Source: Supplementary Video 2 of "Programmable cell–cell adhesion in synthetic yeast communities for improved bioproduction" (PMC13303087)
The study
The authors delete seven native flocculation and agglutination genes from Saccharomyces cerevisiae (strain 007Δ), add back chosen adhesion genes, and test them in cocultures of two strains that each need a nutrient from the other.

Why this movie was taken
It is one of a set of time-lapses of cross-feeding pairs with or without the flocculation gene FLO1; this is the Lys–Ade pair with FLO1. Green cells (sfGFP) are 007Δ lys2Δ FLO1, which cannot make lysine; red cells (mRuby2) are 007Δ ade8Δ FLO1, which cannot make adenine. The colours report strain identity only. Single panel, confocal microscope, 20× objective, minimal medium, 30 °C. The two strains were mixed for 1 h before mounting. The methods give one image every 30 min for 36 h, but the caption says 48 h; no clock or scale bar is visible in the frames supplied, and the file may contain repeated frames.

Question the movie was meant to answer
How are the two strains arranged when both carry FLO1, and do their numbers and arrangement change over time?

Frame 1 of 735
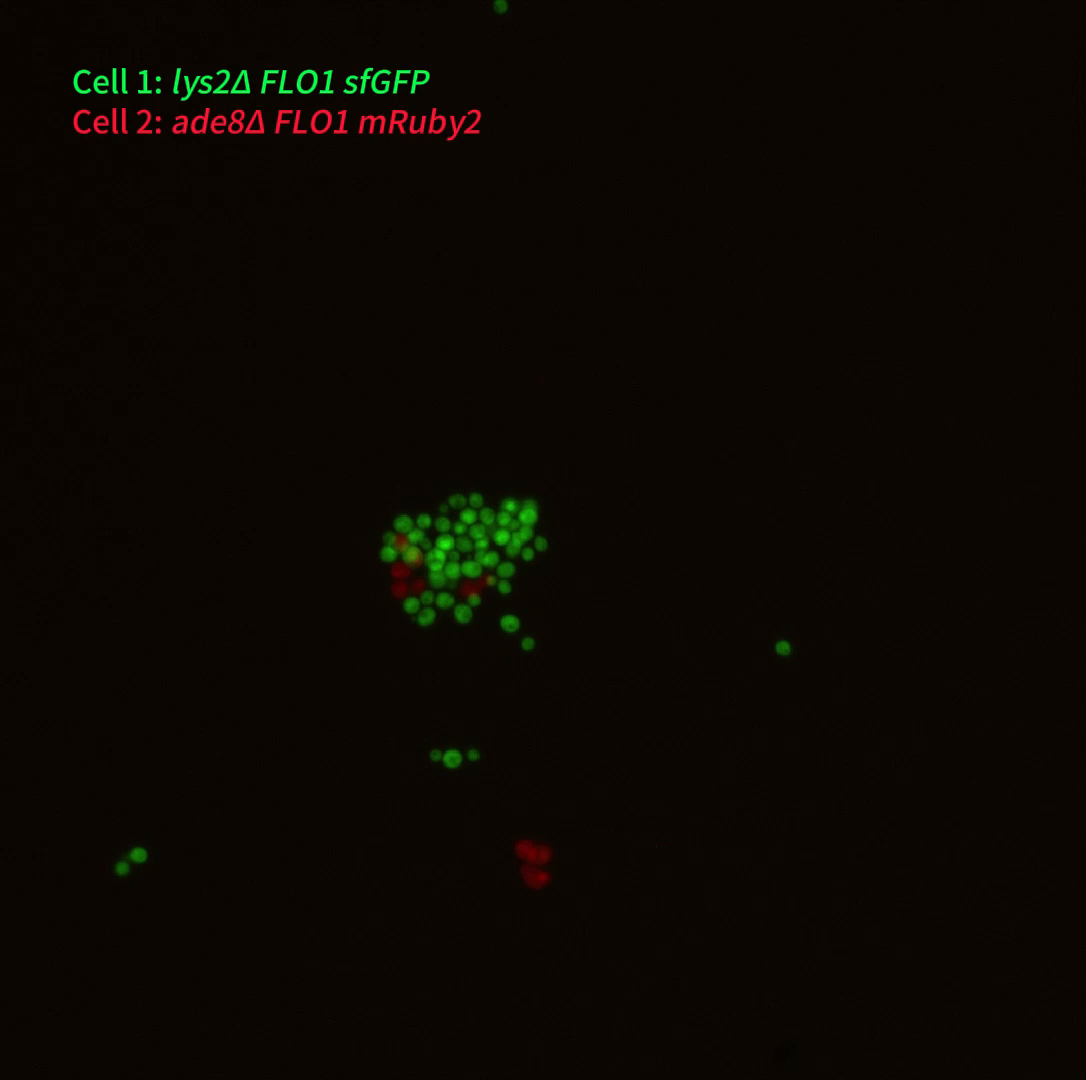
Two budding-yeast strains here have to feed each other. The lys2Δ cells (sfGFP) cannot make lysine and the ade8Δ cells (mRuby2) cannot make adenine, so in minimal medium each depends on what its partner releases, plus any internal reserves. Both carry FLO1. From other work, Flo1 is a cell-wall lectin that binds mannose chains on neighbouring walls in a calcium-dependent way. Because those mannans coat both strains, Flo1 should stick cells together without regard to strain, and with the native adhesins deleted it is probably the main glue. Close contact should shorten the diffusion path for shared nutrients, and the movie tests whether such aggregates stay mixed and grow.

At the start, adhesion has already built one mixed floc: roughly 50 lys2Δ cells hold a handful of ade8Δ cells, grouped along one side and the lower part of the floc. Where the two signals overlap, cells probably lie above one another. A small clump of ade8Δ cells sits apart, as do a few lys2Δ cells, some single and some in small groups; one large cell flanked by two small ones may be a mother with buds or daughters. The partners are in contact but unevenly represented, so scarce ade8Δ cells may limit lysine supply. One frame cannot show whether anything is growing.

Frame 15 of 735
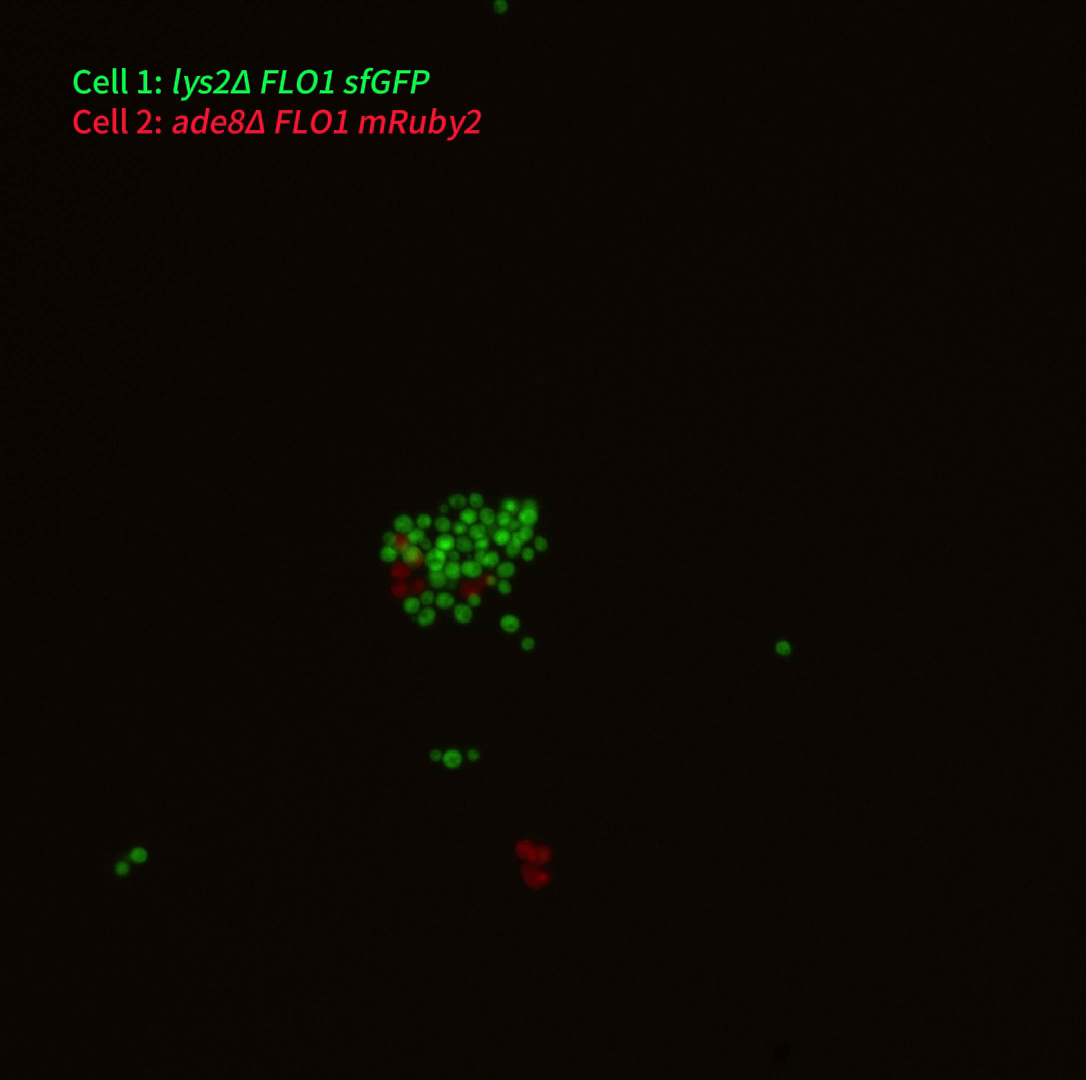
The two strains have not moved on from their starting state, because these frames still show the starting image. Every lys2Δ and ade8Δ cell, inside the floc and outside it, matches the first frame exactly, so no experimental time has passed.

The stillness therefore says nothing about the physiology: not about a lag, not about how long stored lysine or adenine might last, and not about how firmly Flo1 holds the floc. The small cells beside the larger lys2Δ cell cannot yet be called growing buds, because telling a bud from a resting neighbour needs a real time step.

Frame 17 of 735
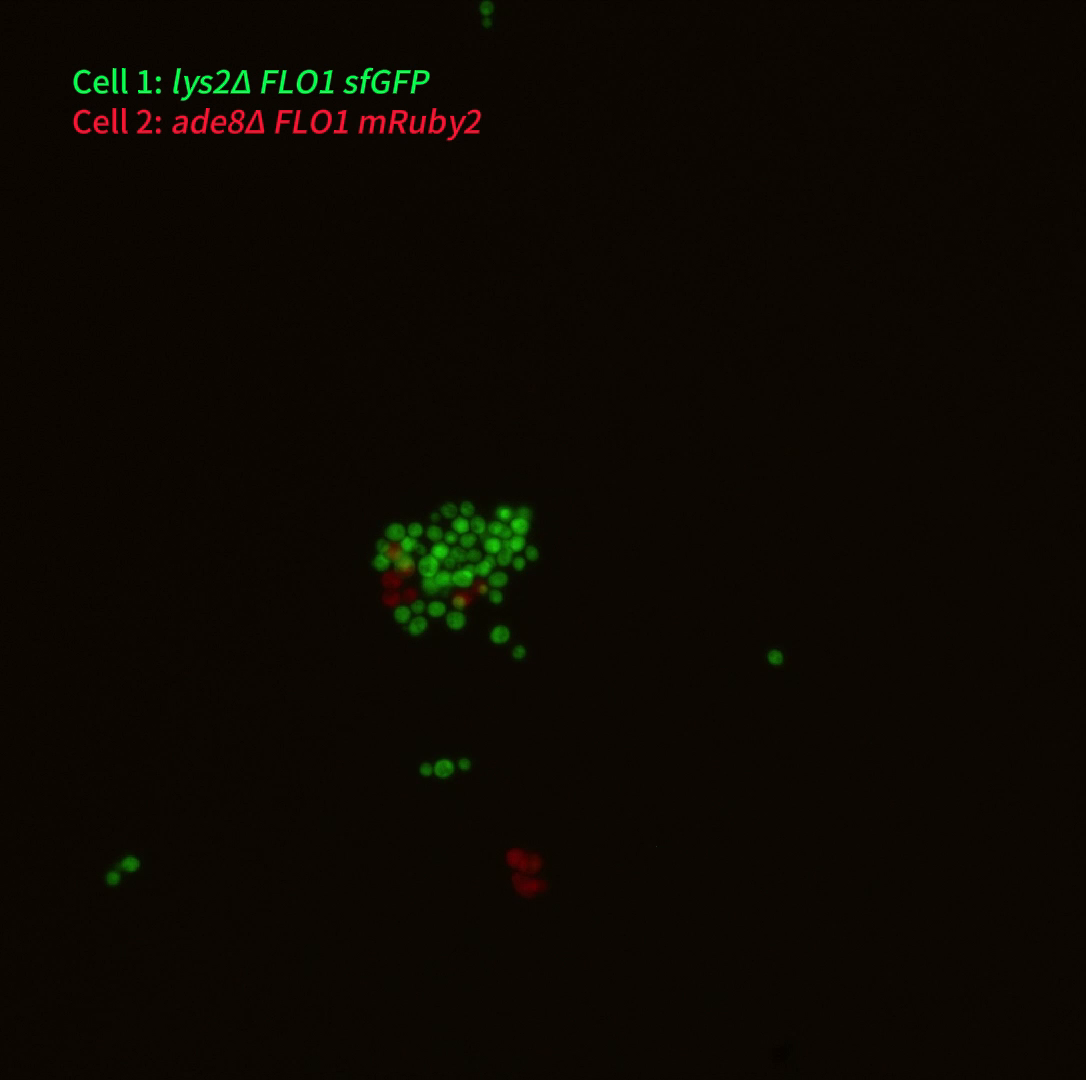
The partners are barely changing: over this step both strains stay glued in the same floc, with nearly every lys2Δ and ade8Δ cell keeping its neighbours and no clear rise in numbers. Floc and isolated cells shift together, so that displacement is stage drift rather than cell movement. Against that shared shift, one lys2Δ cell at the lower edge slips about half a cell width onto the ade8Δ cells there, a local resettling that Flo1's many weak, reversible bonds would probably allow. The left small cell of the isolated lys2Δ trio swings slightly and may be larger. A faint bump on one cell of the distant pair, already visible at the start, could be a small bud; both are near the limit of detection. Such slow growth would fit cells living on reserves.

This is the first real time step, since the earlier frames repeated one exposure. Spread over 48 h, the file's roughly 110 distinct images would be about 25 minutes apart, so little growth is expected in a single step.

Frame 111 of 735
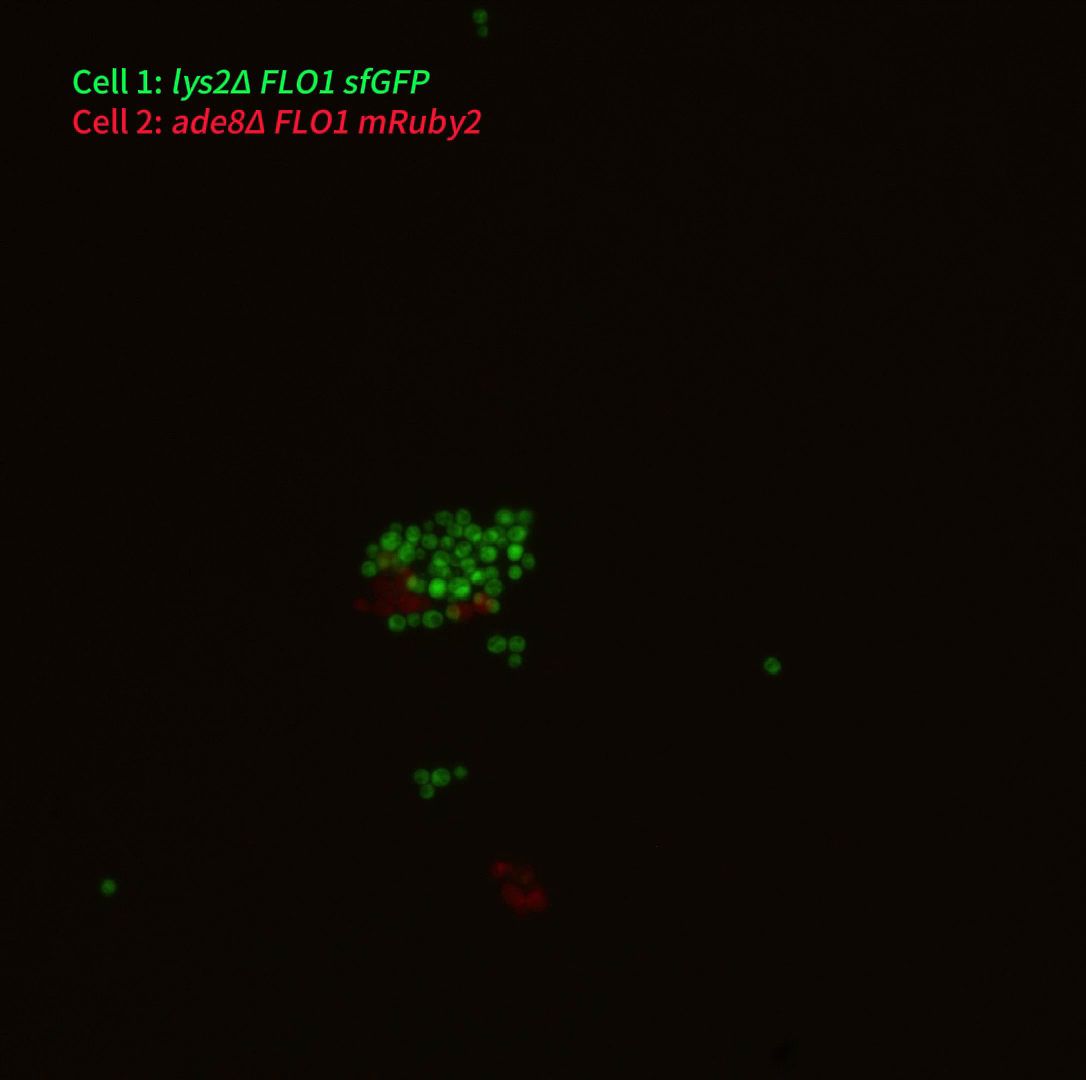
The ade8Δ cells are gaining ground inside the floc, while the lys2Δ cells bud a little and then lose what they gained. Over about 7 hours the area of ade8Δ signal grows by nearly half, and the left patch extends beyond the lys2Δ edge. In other work, ade8 mutants without a purine source stop increasing in number after about two hours [PMC8780165], so lys2Δ neighbours are probably supplying some. The patch also blurs and dims, so part of the spread could be rearrangement or defocus; the dimming could be dilution by growth or bleaching.

The lys2Δ cells appear to grow on limited reserves. Early on, the isolated trio gains a fourth cell and the pair below the floc buds a third, and neither adds more. At the floc's lower rim, two small buds enlarge over several hours; then, within one image, both buds and the two larger cells beside them vanish together. With no matching cells nearby, they probably detached, so Flo1 holds most of the floc but not all of it. Births and losses roughly cancel.

One of the distant lys2Δ pair also disappears, together with its small bump. The detached ade8Δ clump expands early and then levels off, while the floc's ade8Δ patch keeps spreading, as local feeding would predict.

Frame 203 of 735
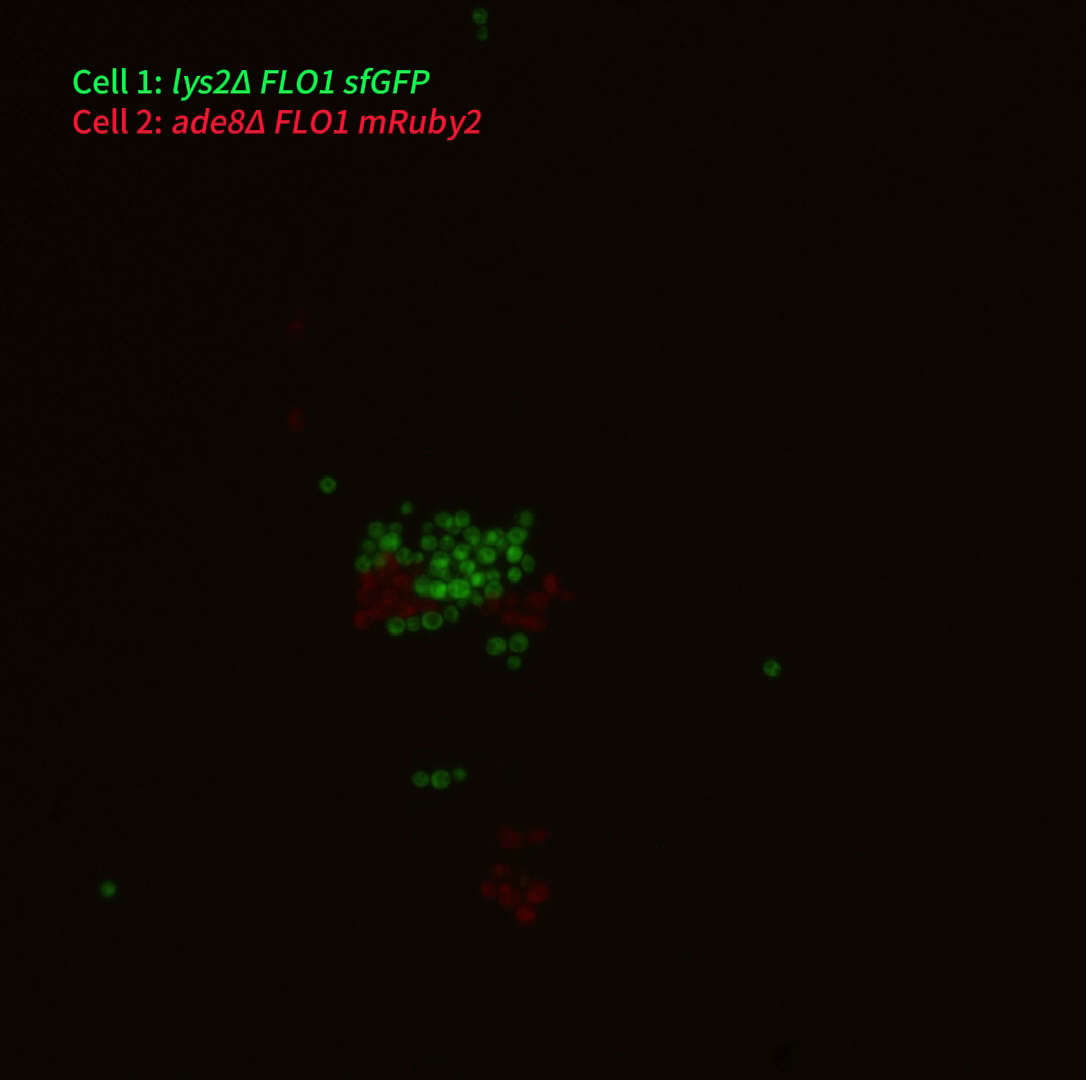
The ade8Δ cells keep gaining ground while the lys2Δ cells still show no clear net growth. The left ade8Δ patch fills in, and a few cells at the lower right become about eight, spreading beyond the floc's edge. Lys2Δ neighbours probably leak adenine or a related purine faster than the ade8Δ minority returns lysine; stalled, lysine-starved lys2Δ cells may be the source. Daughters staying beside mothers would give these single-strain patches even though Flo1 probably binds both strains, though some cells may simply have slid out.

Flo1 adhesion is leaky. Early on, a lys2Δ cell settles apart at the upper left, and a gap opens in that flank; later the isolated quartet loses a member. Two faint ade8Δ cells shift position above the floc, too loose to count as births.

The detached ade8Δ clump is enlarging again, partly through a shifting pair that may have drifted in. That weakens my earlier contrast between it and the floc: contact with lys2Δ cells may not be required if purines diffuse.

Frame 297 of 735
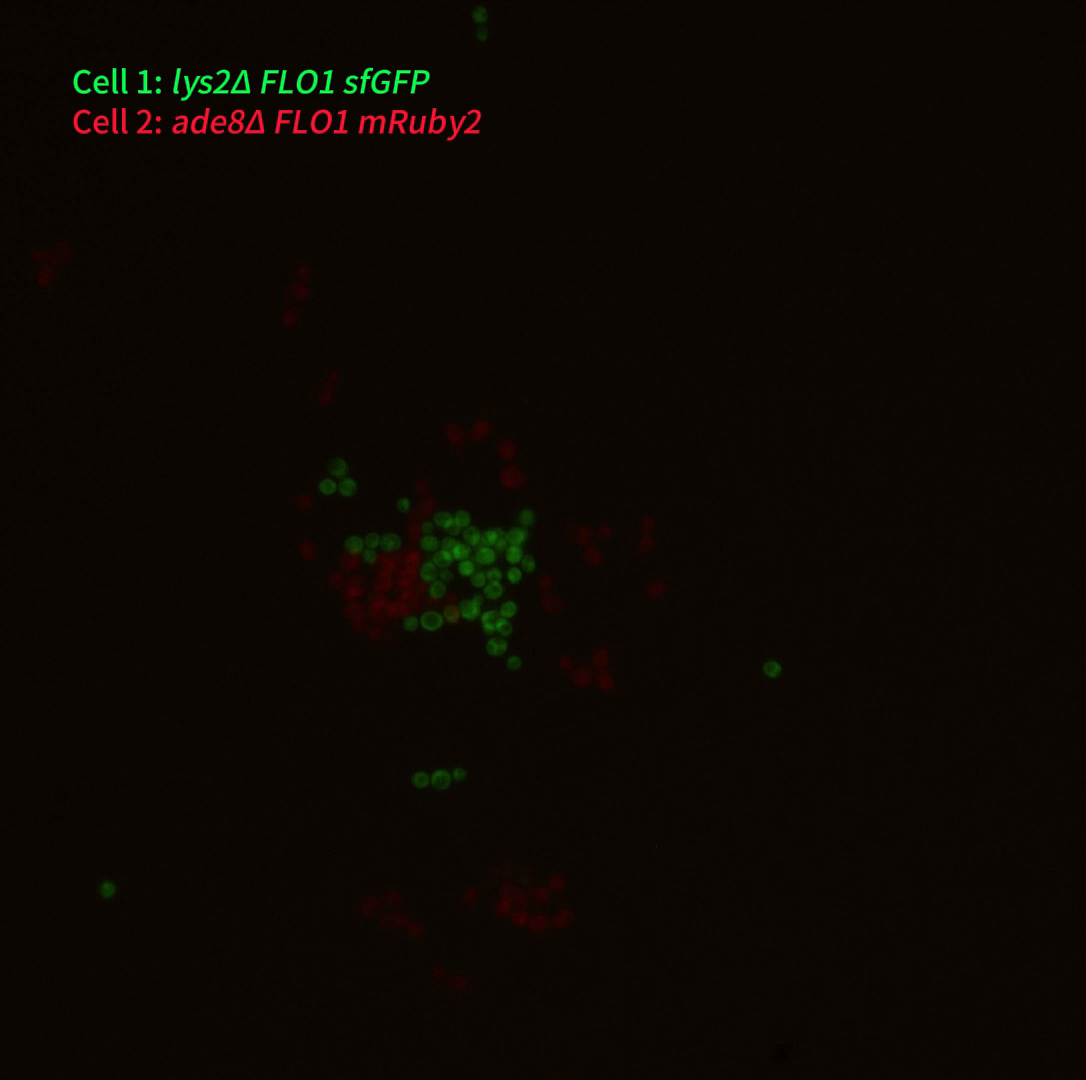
The ade8Δ strain is still expanding, but its new cells are now scattering rather than building a larger mixed floc. Its signal area roughly doubles in about 6.5 hours. Its left patch gains cells and pushes a file upward between the left lys2Δ cells and the main lys2Δ body. The lower-right patch pulls away and breaks into loose groups, and the detached clump enlarges and sheds small clusters. Some distant groups may have drifted in, but the broad increase suggests continued purine supply.

The lys2Δ cells mostly rearrange. The cell at the upper left becomes a trio by relocation and not birth: a pair appears between it and the thinning floc flank in one image, and lies against it in the next. Midway, the central mass loosens and spreads downward to meet the outlying cells. The isolated trio and singles do not grow, consistent with lysine shortage.

Roaming ade8Δ groups beside fixed lys2Δ cells weaken my assumption that Flo1 binds both strains equally well here. Lower Flo1 display on ade8Δ cells, or growth and flow breaking weak bonds, could explain this; strain labels cannot distinguish them.

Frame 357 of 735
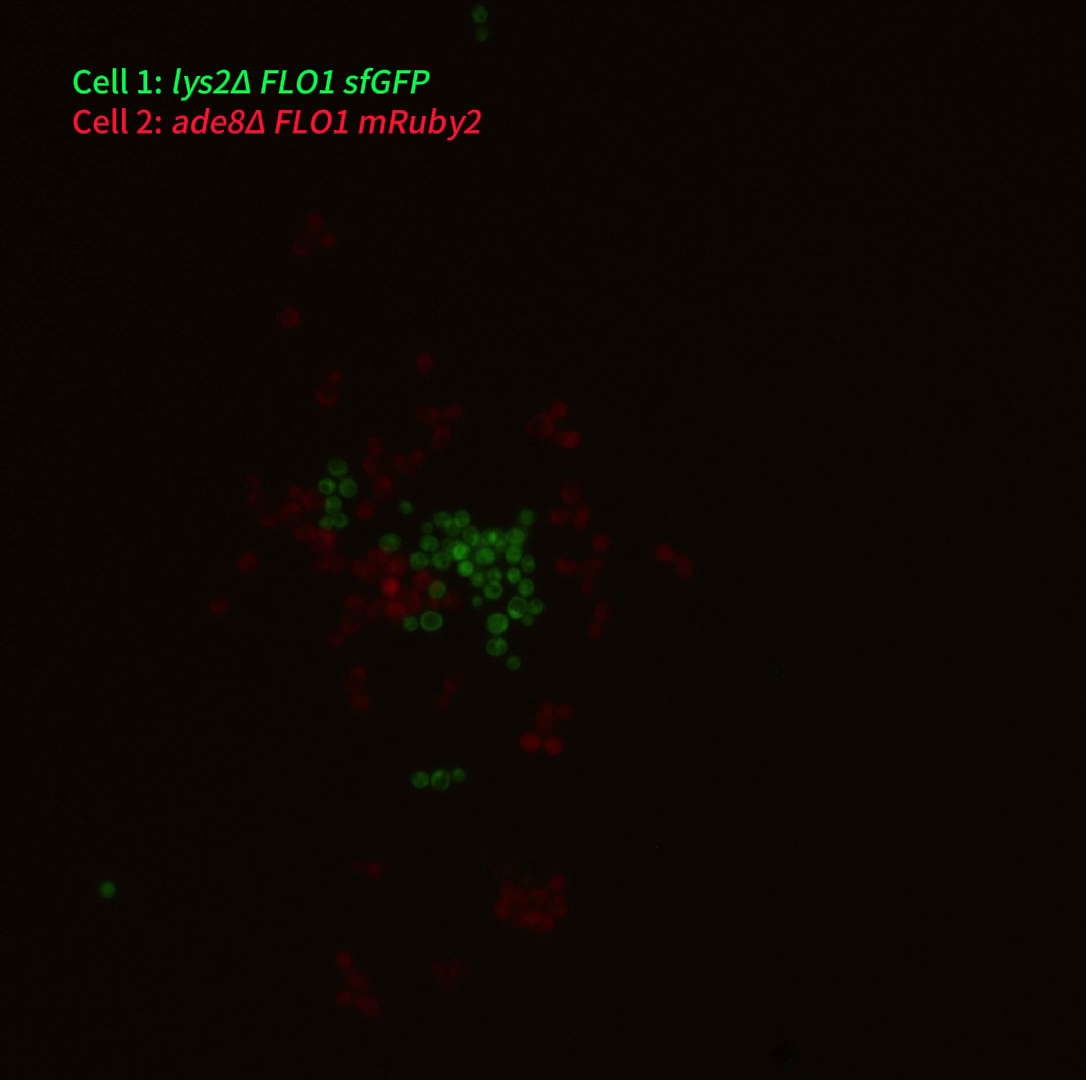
The ade8Δ strain is now spreading around the lys2Δ cells instead of intermixing with them. Its left patch abruptly loosens early in the interval, then its cells extend outward and upward until they surround the upper-left lys2Δ trio, while loose ade8Δ groups collect along the floc's opposite flank. Total ade8Δ numbers probably rise, implying a continuing purine supply, but the patch also thins, so much of this is redistribution. The lower clump compacts without clear growth.

The lys2Δ cells gain ground nowhere. As the patch opens, three cells leave the left flank together and later join the trio, making six. That is relocation without births, and it supports the same reading of how the trio arose. The lower floc also rearranges and opens a gap, and the single cell far to the right disappears at the end, probably detached.

Many lys2Δ cells hold exact positions, even isolated ones with no neighbours. Some may therefore be stuck to the glass, so their stillness is weaker evidence for Flo1 bonds than I implied.

